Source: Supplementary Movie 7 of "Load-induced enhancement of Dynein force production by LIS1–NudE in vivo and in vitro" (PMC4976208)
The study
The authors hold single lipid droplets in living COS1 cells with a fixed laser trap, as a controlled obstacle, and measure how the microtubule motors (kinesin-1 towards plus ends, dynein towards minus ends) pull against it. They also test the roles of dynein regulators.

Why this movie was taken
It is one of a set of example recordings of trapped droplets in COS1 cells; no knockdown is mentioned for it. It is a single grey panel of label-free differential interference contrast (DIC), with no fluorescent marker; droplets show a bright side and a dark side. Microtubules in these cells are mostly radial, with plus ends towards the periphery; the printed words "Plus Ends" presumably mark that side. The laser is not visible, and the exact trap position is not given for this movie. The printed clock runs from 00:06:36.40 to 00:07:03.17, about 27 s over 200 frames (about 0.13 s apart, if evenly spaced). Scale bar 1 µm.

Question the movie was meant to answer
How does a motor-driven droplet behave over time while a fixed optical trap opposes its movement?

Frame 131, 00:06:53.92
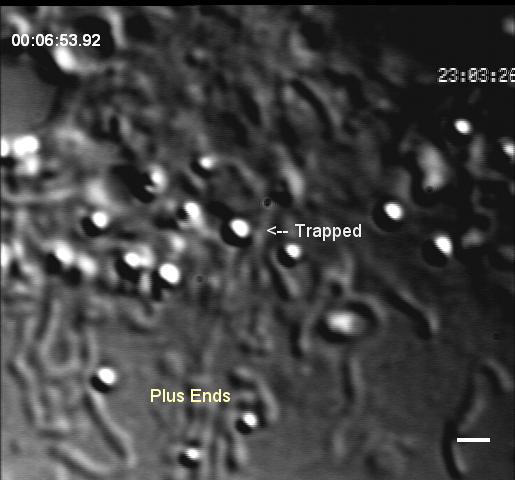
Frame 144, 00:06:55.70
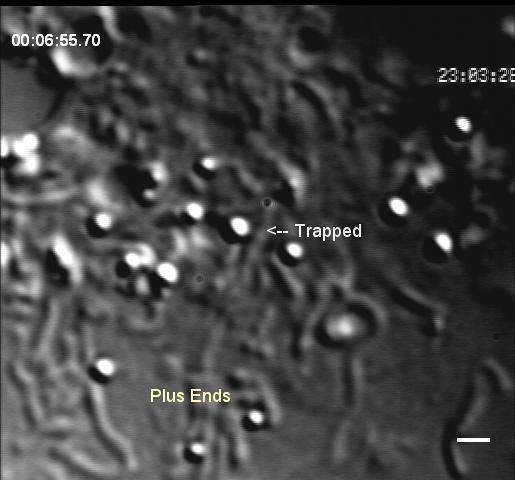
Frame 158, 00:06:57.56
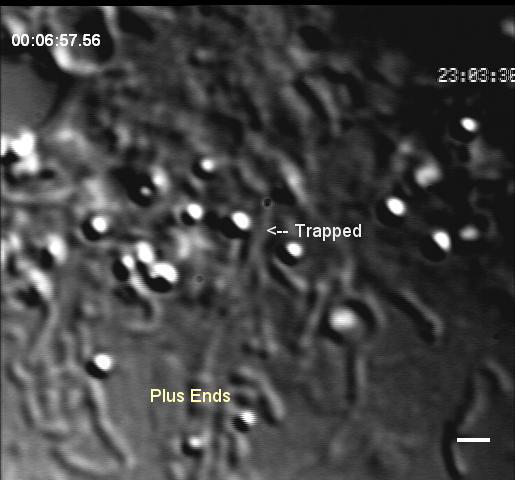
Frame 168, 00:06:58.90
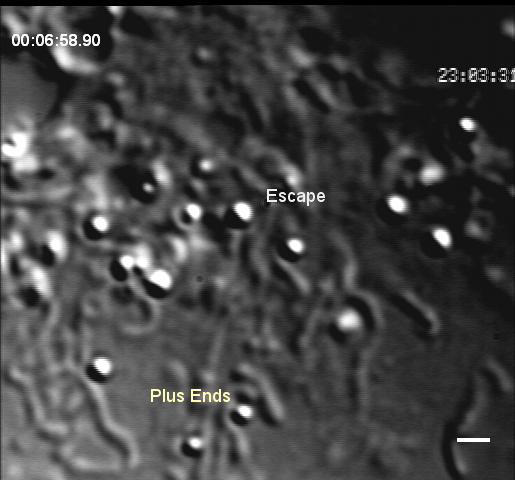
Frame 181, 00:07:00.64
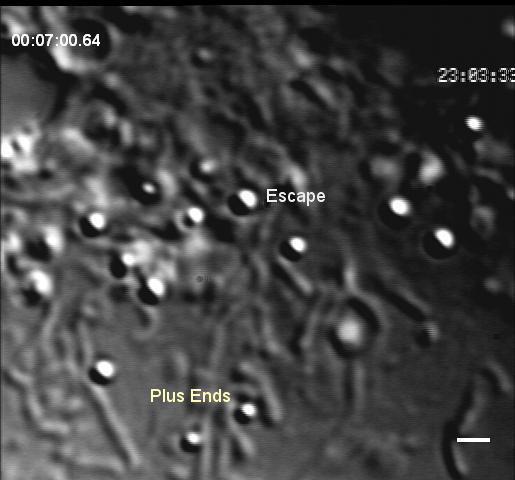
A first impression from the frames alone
The escaping droplet is slowest near the presumed trap centre and speeds up as it moves outward. Seen: the second pull covers about 0.05 µm in 1.8 s (about 0.03 µm/s), then about 0.17 µm in the next 1.9 s (about 0.09 µm/s). It pauses near 0.25 µm, then reaches about 0.5 µm/s and later 0.6-0.7 µm/s. Established: near its centre a trap acts like a spring, so load is lowest there, and a single dynein would be expected to move fastest at the start and slow as load builds. Inference: trap load alone does not explain the slow start. Possible causes are opposing kinesin-1, a passive tether or crowding that must yield first, gradual recruitment or activation of dyneins, or a rest site that is not the trap centre. The last fast phase could simply be the trap weakening past its edge, but that does not explain the creep inside about 0.1 µm.

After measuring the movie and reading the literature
One trapped droplet creeps, then speeds up escaping
One fat droplet held by a laser in a living cell first crept and then sped up as it escaped, but only one of three other escapes measured the same way did this, and the cause of the slow start is untested.

What is missing comes first. The trap was not calibrated for this droplet, motors were not perturbed, and the authors' 2 kHz records are not available, so no cause can be shown. What can be tested is whether this escape accelerates and whether others do.

It does. Two trackers agree on 29±2 nm/s for the first 50 nm (frames 131-144), 94±5 to 0.25 µm, 328±33 to 0.54 µm and about 640 to 0.72 µm, then a slowdown. Frame drift is at most 17 nm per step. The first 50 nm taken alone lies inside the full range of slopes seen at rest (-60 to +58 nm/s), though outside quiet rest; the later steps lie outside both. The droplet fell back to one point from both sides, which supports that point as the trap centre.

A spring-like trap should slow a fixed team of motors as they pull outwards. This droplet's first pull looked like that: 304 nm/s over 30-100 nm, 61 over 100-200, then near-stall. Its escape crossed 30-100 nm at 32 nm/s. If the trap stayed put, load does not explain the difference. But the first pull followed capture of a moving droplet, while the escape began from rest, and a moved trap is not excluded.

Counts narrow the claim. A slow, accelerating start recurs in one of three other scaled escapes: Movie 6 does it, Movie 9 starts fast, slows and partly recovers, and Movie 8 is fast from the start. The contrast between pulls is found in one of three droplets with both measured: Movie 8 gives 435 then 511 nm/s, Movie 6 gives 84 then 52. In pixels, a failed Movie 3 pull starts steadily, and Movie 4 starts fast, stalls and creeps before escaping. Knockdown movies were not opened.

The late speed-up is ordinary. The authors mark the maximum trapping force at 0.2 µm, and their own example creeps, climbs, pauses and shoots past that line (Fig. 1b). They do not comment on speed against position in what I read; Figs 2-6 were not viewed.

The early creep stays open. Few engaged dyneins, opposing kinesin or a tether would fit. So would a second body: a dark out-of-focus object closes on the droplet from about 1 to 0.7 µm as the creep begins and ends near the trap site. It was also close during the fast first pull. The authors call double trapping common.

I confirm the observation for this droplet and support the interpretation in part. It is a further example of a profile already plotted in the source paper.

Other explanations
The percentages are judgements and are not exclusive.
Second body in or beside the trap, about 30%: a dark out-of-focus body closes from 32-34 px (about 1 µm) at frames 88-120 to about 22 px by frame 146, and after the escape stays about 16 px (0.5 µm) from the approximate trap centre. Against: it was at 25-28 px during the fast first pull, and segmentation is biased when the two touch. Movie 8 shows a second body at its trap site yet a fast escape; Methods call double trapping quite common.
Opposing kinesin-1 or a tether, about 25%: the dip towards the plus end at frames 101-109 is compatible; no direct evidence.
Gradual dynein engagement or LIS1-NudE use, about 20%: compatible with the paper's multi-dynein model; its purified-droplet results argue against recruitment from cytosol, and its adaptation is in duration and force, not starting speed.
Microtubule or cytoplasm carrying a stalled droplet, about 15%: some neighbours moved 100-200 nm the same way, others did not, and there was no net frame shift.
Rest site not the trap centre, or trap moved between pulls, about 15%: two-sided returns argue against the first; the second would undo the comparison of the two pulls.
Tracking noise or drift: under 5% for frames 144-181, about 20% for the first 50 nm taken alone.

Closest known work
PMC4976208 (source, opened) is nearest: same experiment; Fig. 1b already shows creep followed by run-away past the trap edge. Left as new: only the measured speed profile of this event and its contrast with the same droplet's first pull.
PMC6335402 (opened, passages only): same group and assay; detachments within 200 nm of the trap centre count as attempts, double trapping common; no initial-creep analysis in the passages returned.
PMC4674899 (opened, passages): axonal endosomes pulling on a tether stall gradually and recoil, with shoulders attributed to dyneins sharing load. Same: elastic load, several dyneins. Differs: they decelerate with extension, like this droplet's first pull and unlike its escape.
PMC6904222 (abstract only): resisting kinesins in a team slow the microtubule; in vitro.
PMC5954897 (abstract only): opposing motors on phagosomes against an optical trap. The literature search was short and missed papers outside its index.

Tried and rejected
Rejected: camera or stage drift and tracker bias. Patch-flow shifts scattered from -121 to +242 nm and were not used. First Movie 4 track jumped to another droplet; redone from frame 185. Movie 9 after about frame 246 loses focus and the droplet; late speeds discarded. The Movie 6 scale was taken from the bar as seen, because automatic detection caught the clock text instead. Movies 3 and 4 were left in pixels. Dropped after rechecking: any general claim that winning pulls start slower than failed ones.

